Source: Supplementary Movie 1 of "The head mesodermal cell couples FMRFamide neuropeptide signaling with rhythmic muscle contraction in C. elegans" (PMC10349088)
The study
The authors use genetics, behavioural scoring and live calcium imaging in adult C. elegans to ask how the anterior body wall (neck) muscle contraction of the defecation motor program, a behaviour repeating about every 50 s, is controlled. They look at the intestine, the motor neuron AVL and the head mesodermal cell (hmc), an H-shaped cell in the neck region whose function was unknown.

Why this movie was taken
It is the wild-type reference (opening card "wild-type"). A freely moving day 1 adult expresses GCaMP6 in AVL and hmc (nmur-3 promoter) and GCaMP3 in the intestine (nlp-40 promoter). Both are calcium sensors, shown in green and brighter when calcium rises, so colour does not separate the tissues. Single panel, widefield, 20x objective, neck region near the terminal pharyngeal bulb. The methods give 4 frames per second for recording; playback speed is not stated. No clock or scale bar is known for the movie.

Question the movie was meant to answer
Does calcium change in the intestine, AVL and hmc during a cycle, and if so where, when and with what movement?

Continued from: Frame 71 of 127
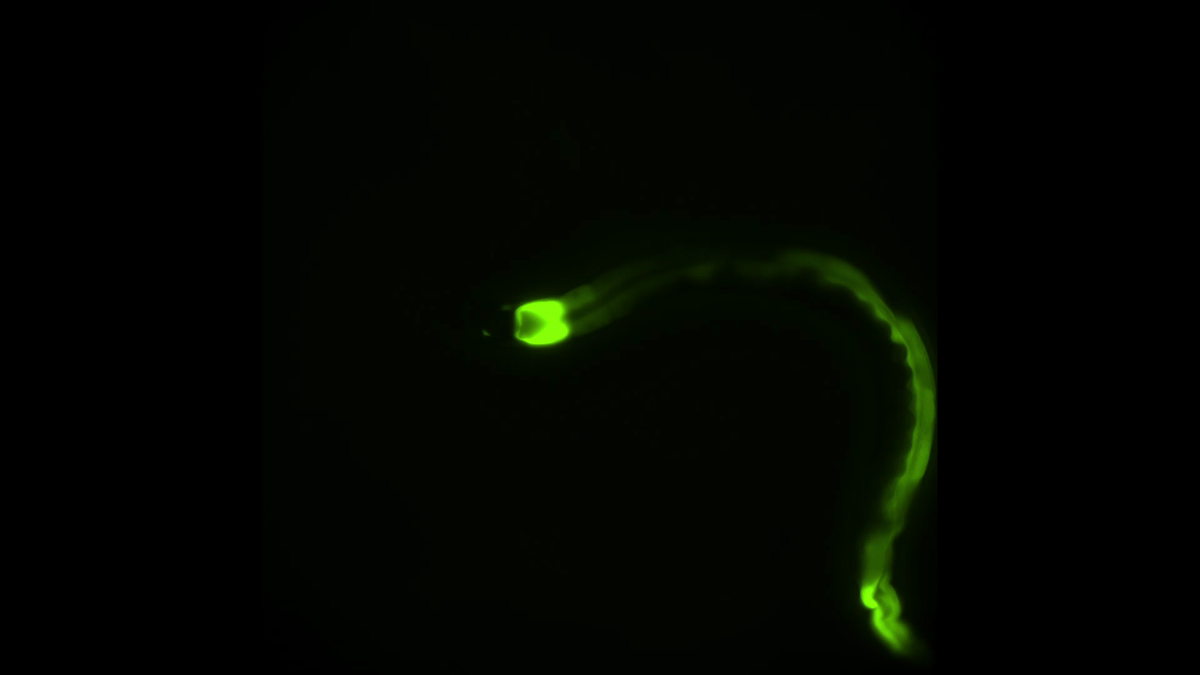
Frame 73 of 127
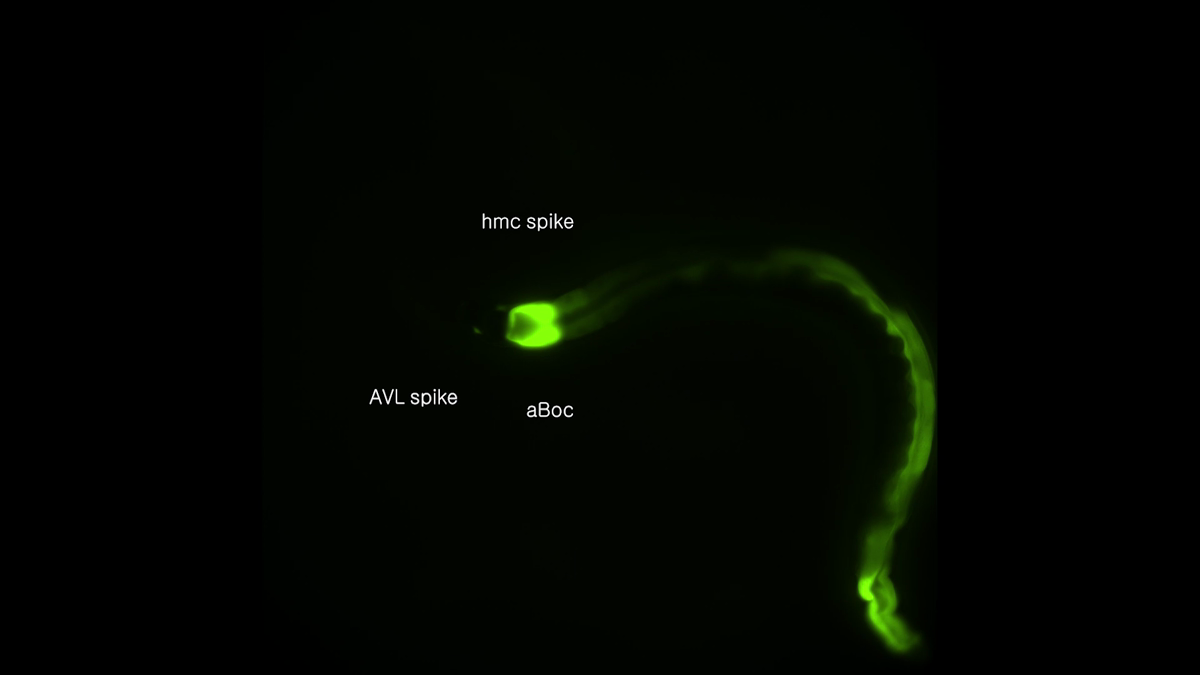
The system has probably reached the hand-off from gut to head, but neither AVL nor the hmc has visibly responded. The authors' labels "AVL spike", "hmc spike" and "aBoc" (anterior body contraction) appear here, so they mark a response about to be seen or too small to detect yet. Their placement suggests that the farther-forward spot is AVL and the one beside the gut's front is the hmc. Both stay weak and keep their distances from the anterior ring, so the neck has not clearly shortened.

In earlier work, NLP-40 acts through the receptor AEX-2 on AVL, which can fire calcium action potentials. That would explain a sudden spike after a long delay, but three labels appearing together do not give the order of AVL and hmc.

The ring and hind gut shift forward together, fitting continued crawling. Posterior cells stay bright, so the gut's calcium has not fully recovered as the head steps approach.

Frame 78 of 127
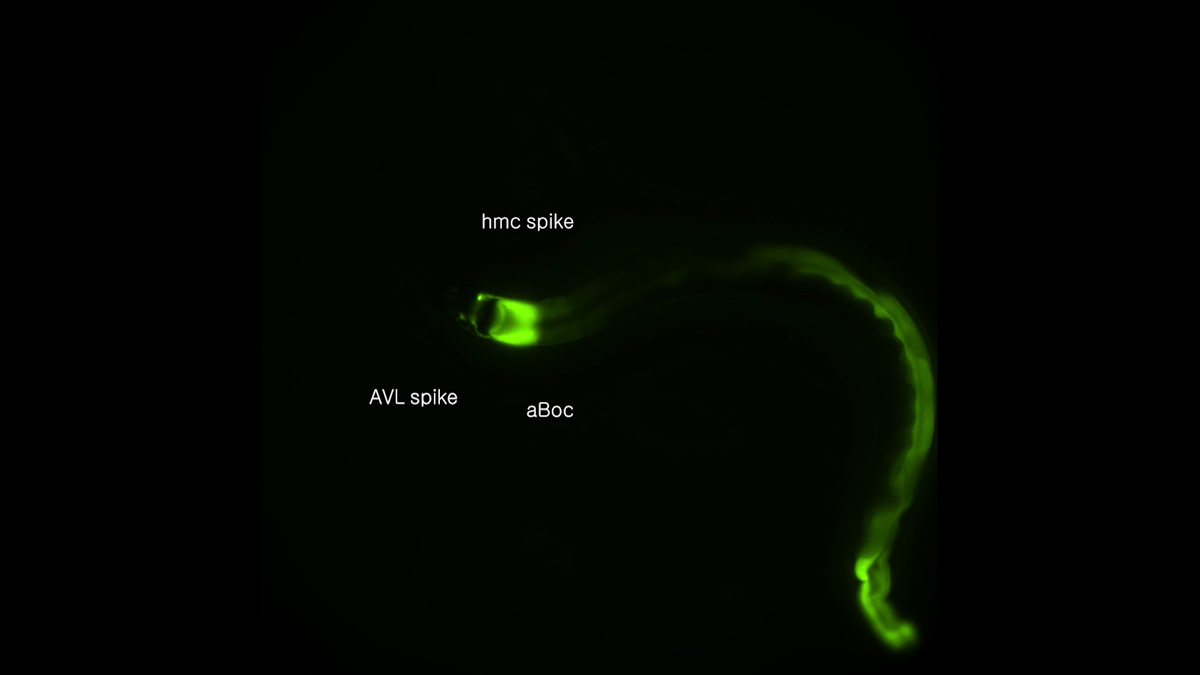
The signal has now reached the head: calcium rises abruptly in the hmc and in AVL's axon, late in the interval and within the same recorded image. The hmc spot goes from faint to saturated at its centre, and its processes light up with it. A thin band runs from the hmc body around the front of the gut to the ventral side, and bright branches gather there. This matches the hmc's known shape, with lateral processes that encircle the pharynx near the terminal bulb and join ventral ones (PMC12377808), so most of these branches are probably hmc. AVL's own spot, farther forward, brightens only slightly. A faint strand, absent before, now continues rearward along the ventral edge far behind the neck. That is where AVL's axon runs, so AVL is probably firing too. Which cell leads cannot be resolved. A sharper focus may help reveal the processes, but the sudden gain still favours a calcium spike.

Neck contraction is probably beginning. AVL comes slightly closer to the hmc and to the gut behind the ring, and the ring's front turns concave around the dark bulb. The change is small, the hmc has not approached the gut, and the worm is still creeping forward, so head tilt could contribute. Gut behind the ring dims further while the hindmost cells stay bright, so the head responds as anterior intestinal calcium is falling.

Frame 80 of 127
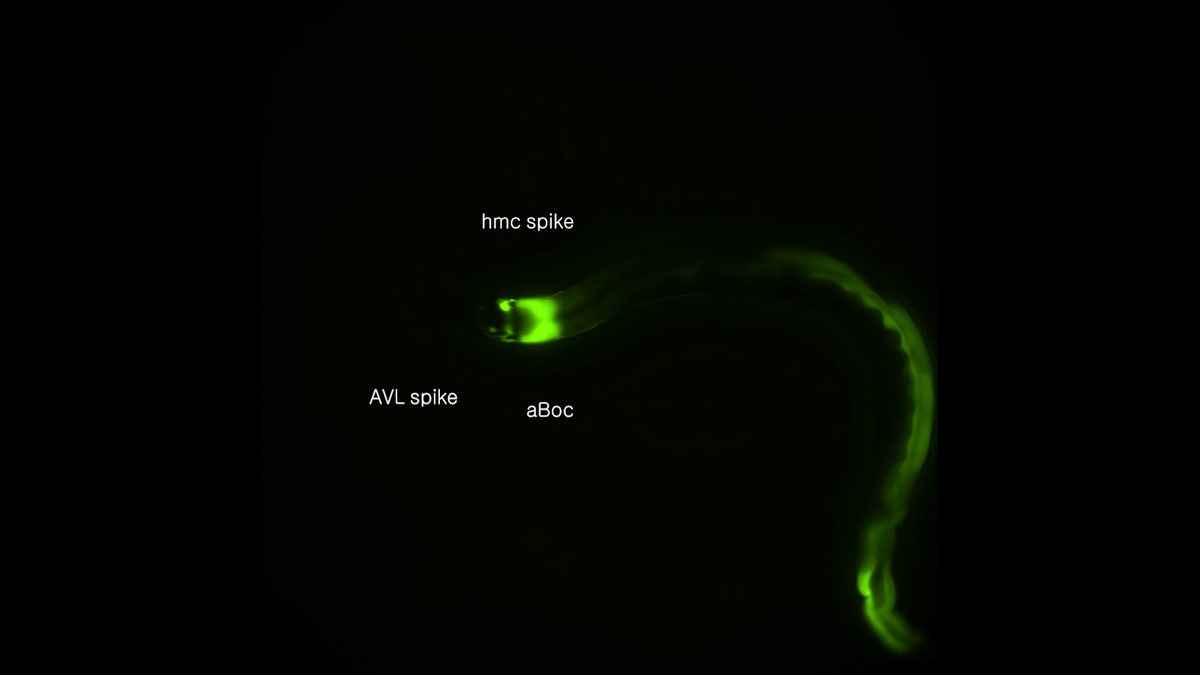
The hmc is now strongly active as the neck muscles contract, so the anterior step is clearly under way. GCaMP in the hmc cell body grows much brighter and broader, while AVL's spot stays modest. A thin process also appears just behind the gut ring on the hmc side, probably a posterior hmc arm. The ventral strand becomes clearer and runs far behind the neck, which favours AVL's axon, perhaps with an hmc arm alongside it nearer the head.

The head pulls back toward the body: hmc, AVL and the ring all retreat, farther than the mid-gut slides backward. Both spots move closer to the ring's rear, and their links to the gut look kinked, as if slackened by shortening. Brief backing up adds to this motion but does not explain the compression. An hmc rise during shortening fits a relay from AVL to muscle, possibly through gap junctions, but does not prove it.

The hindmost gut dims and blurs, so falling calcium there cannot be separated from defocus.

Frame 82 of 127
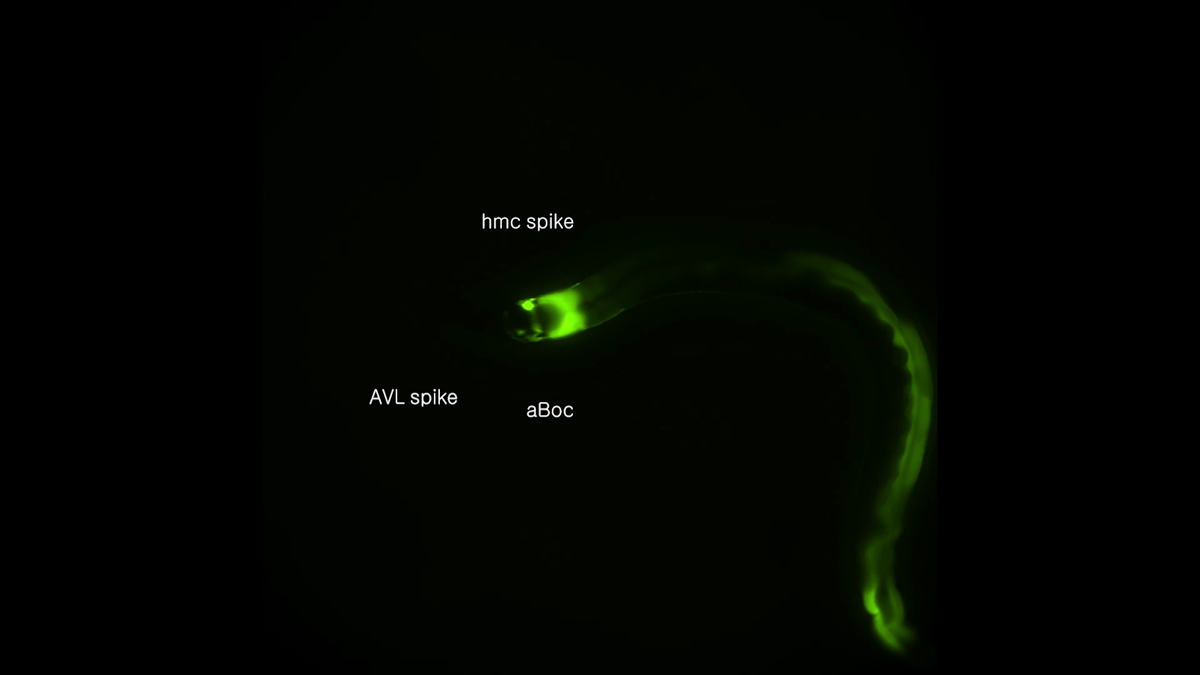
The neck muscles are holding their contraction while hmc calcium stays high and probably still climbs. The hmc body becomes a fuller, more uniform bright spot, and the process just behind the gut ring on its side stands out more, supporting a posterior hmc arm. AVL's spot rises only gently, but the long ventral strand behind the neck is at its clearest so far, so AVL's axon is also active. The two cells differ in apparent response, although expression and focus affect that comparison. The anterior gut ring keeps fading as the head cells rise.

The head pulls back again, but the hmc and AVL keep nearly the same distances from the ring's rear, so the neck shortens little further there. The ring tilts and moves back slightly more than the mid-gut, perhaps because shortening extends behind it. Most of the movement is therefore the body sliding backward, as in brief reversal.

The tail tip barely moves, so the hind gut is pushed toward it and refolds. This looks passive; neither enteric muscle contraction nor expulsion is visible, and the hind gut's dimming remains confounded by defocus.

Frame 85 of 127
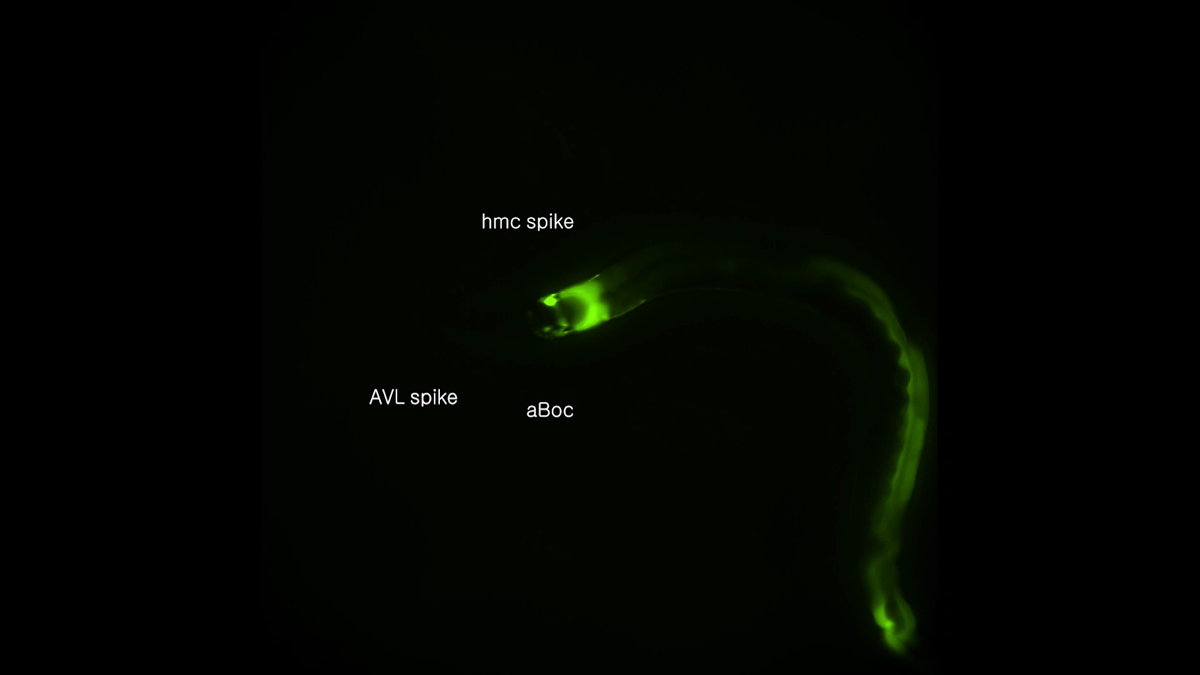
The neck muscles appear to be holding their contraction, with hmc calcium at a sustained plateau. The hmc body stays about as bright and broad as before, though near-saturated signal could hide a further rise. The hmc and AVL keep their spacing from the rear of the gut ring, so the neck neither shortens further nor relaxes. AVL's spot edges up again and its axon stays visible. Sustained hmc calcium fits a cell that keeps neck muscle excited, but the frames cannot show that it does.

Behind the ring, the ventral strand is bright for a short stretch and then continues as a faint thread. This suggests an hmc arm beside AVL's longer axon, although focus may also vary along it.

Head and mid-gut slide backward by similar amounts while the tail tip hardly moves, so the shortening is now at the rear, where the hind gut buckles into a tighter loop. Passive compression during backing remains most likely; early enteric muscle contraction is possible, but expulsion is not visible.

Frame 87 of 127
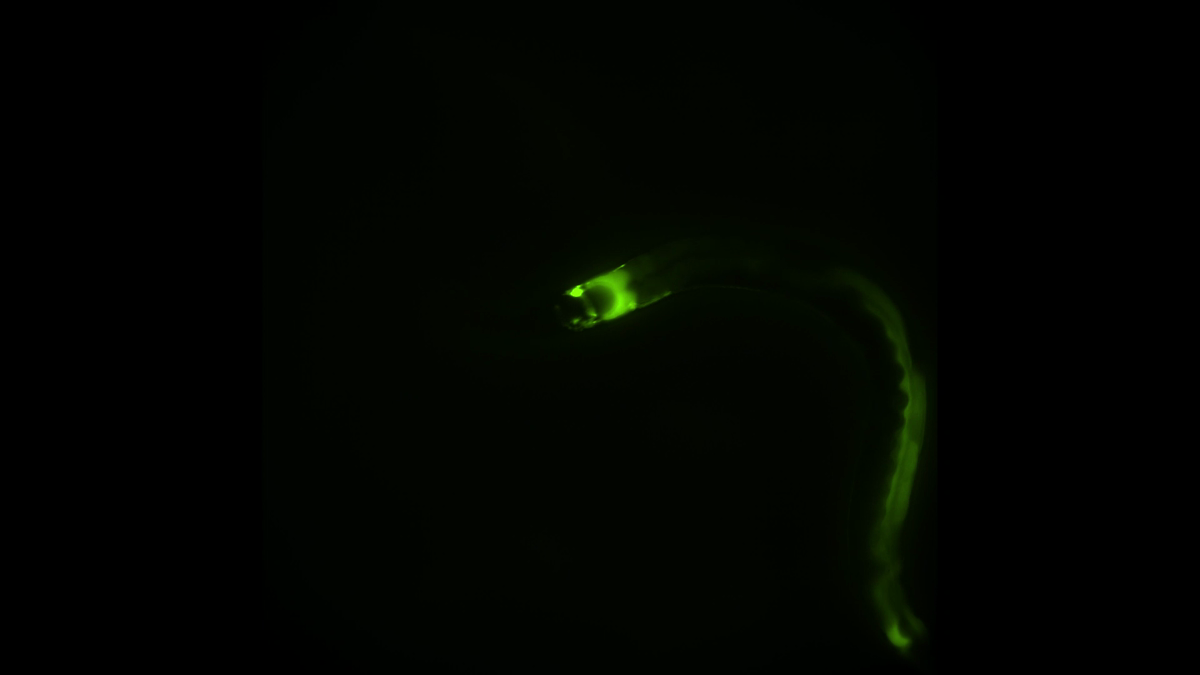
The neck muscles remain contracted and the hmc keeps its calcium plateau while the worm continues to back up. The authors' spike and aBoc labels disappear here, but the response has not ended: the hmc body is as bright and full as before, its posterior arm and the nearby ventral strand still stand out, and the hmc and AVL keep their distances from the rear of the gut ring. AVL's spot, after a series of small gains, is now almost twice as bright as before the spike, while its axon has begun to fade slightly. The cell body's slower climb could be calcium still rising there, glow from neighbouring hmc processes, or better focus. A response lasting this long in the hmc fits its calcium staying up alongside muscle shortening, although slow GCaMP decay could stretch the apparent plateau. The anterior ring loses its last saturated signal, so the front of the gut is recovering while the hmc stays on.

The head, ring and mid-gut all slide tailward by similar amounts, so this is body movement rather than more neck shortening. The tail end again hardly moves, and the hind gut is packed into a shorter, dimmer fold. Backing probably compresses it; enteric muscle contraction could contribute, but no expulsion is visible. Its dimming could be falling calcium or the tail leaving focus.

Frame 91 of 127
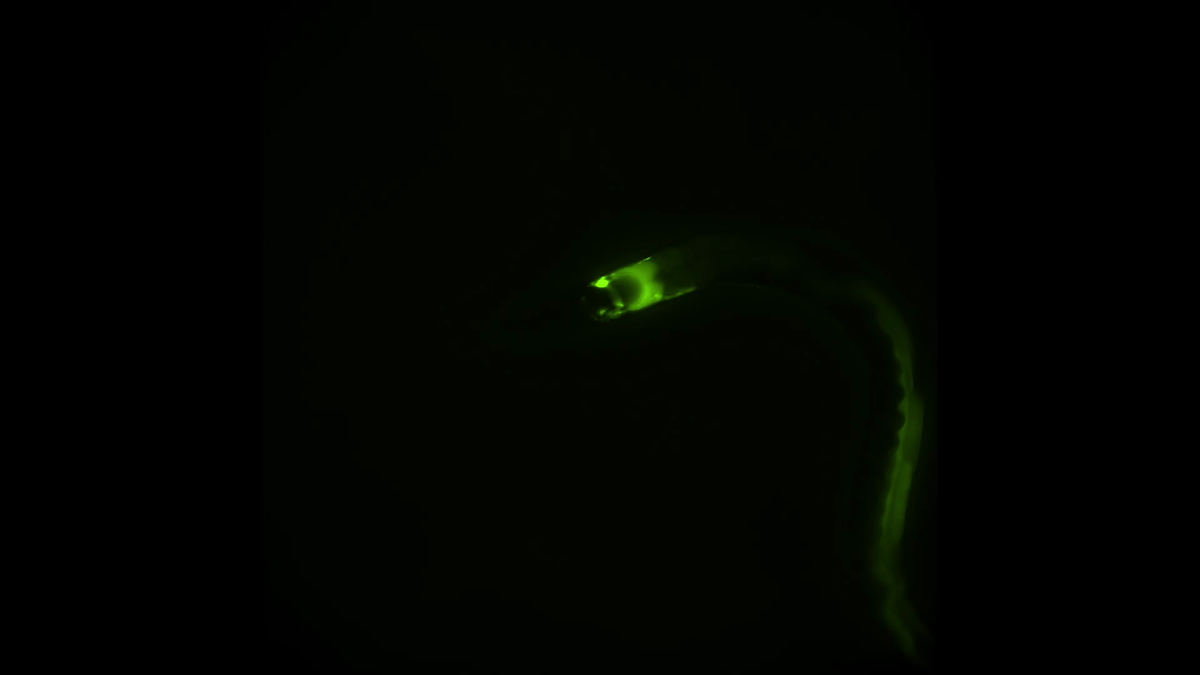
The hindmost intestinal cells are probably now recovering from their calcium rise, while the hmc stays active. The bright terminal end of the gut fades in two successive steps to about the level of the cells ahead of it, and the mid-gut dims more gently. Calcium pumped back into stores would do this, and posterior cells recovering after anterior ones fits the uneven decline seen earlier. The fold also opens as it fades, so less overlap and more defocus at the tail must account for part of the loss.

The tail end now slides backward along with the head and mid-gut, so backing involves the whole body. The fold loosening at this point supports passive compression over enteric muscle contraction as the cause of the earlier packing; expulsion is still not visible.

The hmc body and posterior arm remain bright and keep their spacing from the ring, so the neck has not relaxed. AVL's probable axon fades behind the neck, suggesting falling calcium or a focus change.

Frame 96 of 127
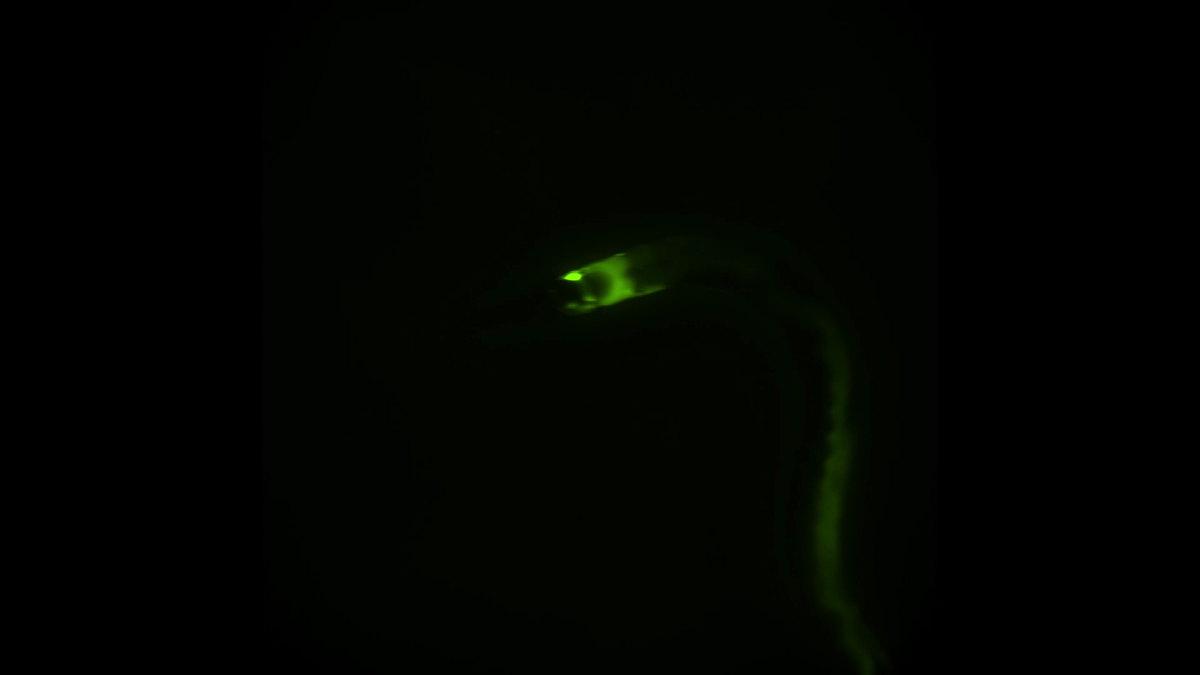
The neck stays contracted with the hmc still active, while the rest of the body backs up. The hmc body keeps its strong GCaMP signal, and its distances to the rear of the gut ring and to the end of the ventral arm hardly change, so there is no sign yet of the relaxation expected if hmc calcium were falling. Its near-saturated signal could still hide a slow decline.

AVL's spot and the ventral branches, probably hmc processes, merge into a soft band at the end of the interval. The ring's edge and the gut blur at the same moment, so defocus explains the merging. AVL's probable axon, however, had already faded in the preceding sharp view, which suggests its calcium is falling while the hmc's is not.

The hind gut's remaining zigzag straightens as its end moves tailward, further supporting passive folding during backing. The tail now reaches the edge of view, so enteric muscle contraction and expulsion cannot be judged. The anterior ring keeps dimming before the blur sets in, so recovery at the front of the gut continues. The mid-gut looks dimmer and broader, which fits blur and does not by itself show further calcium recovery.

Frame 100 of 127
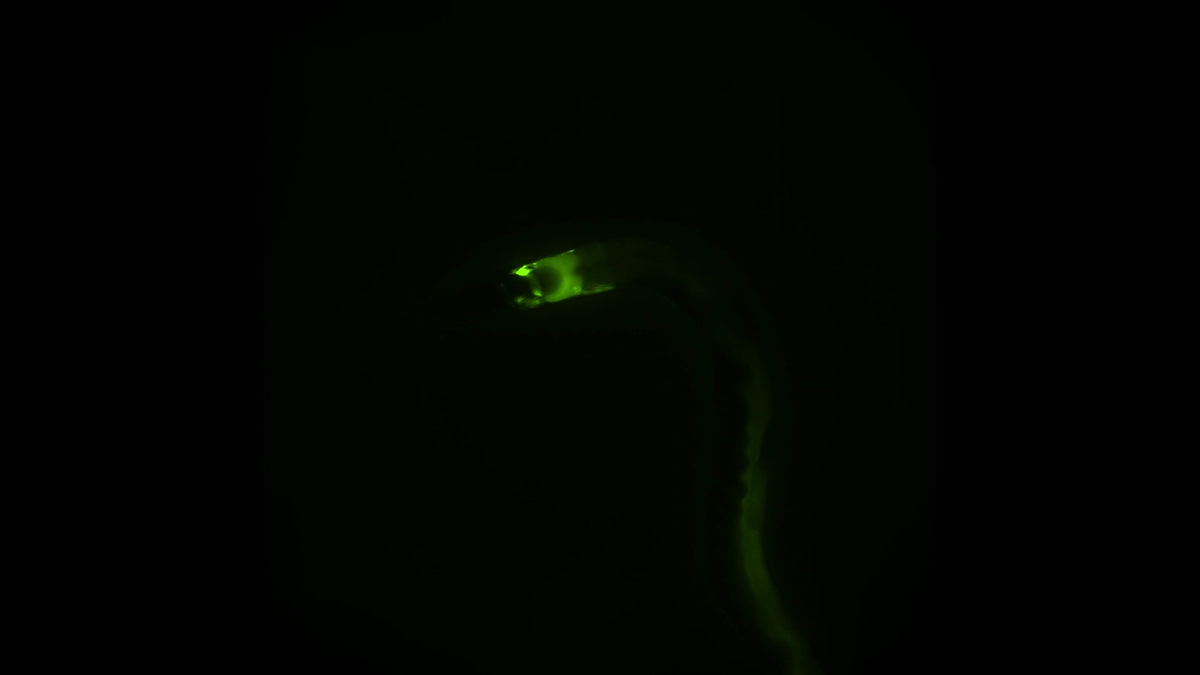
The hmc stays active and the neck stays contracted, while the intestine continues to recover. The mid-gut GCaMP signal falls again even as its scalloped edge becomes clearer, so falling calcium is now a better explanation than the blur I noted before, probably because calcium is being pumped back into stores.

The hmc body is still very bright but looks smaller and less uniform, with fine processes emerging from it. This could be the first decline from its plateau, but sharper focus would also shrink its glow. Its distances to the rear of the gut ring and the ventral arm tip barely change, so the muscles have not visibly relaxed.

AVL's spot and the ventral processes separate again into beads, which supports defocus for their earlier merging and argues against a new spike. The ventral strand resolves into fine strands. The band in front of the ring, present since the spike, is again distinct; it probably is the hmc's lateral process passing around the pharynx to its ventral arm (PMC12377808). AVL's longer axon remains only as a barely visible thread beyond that arm, so its calcium has probably fallen there.

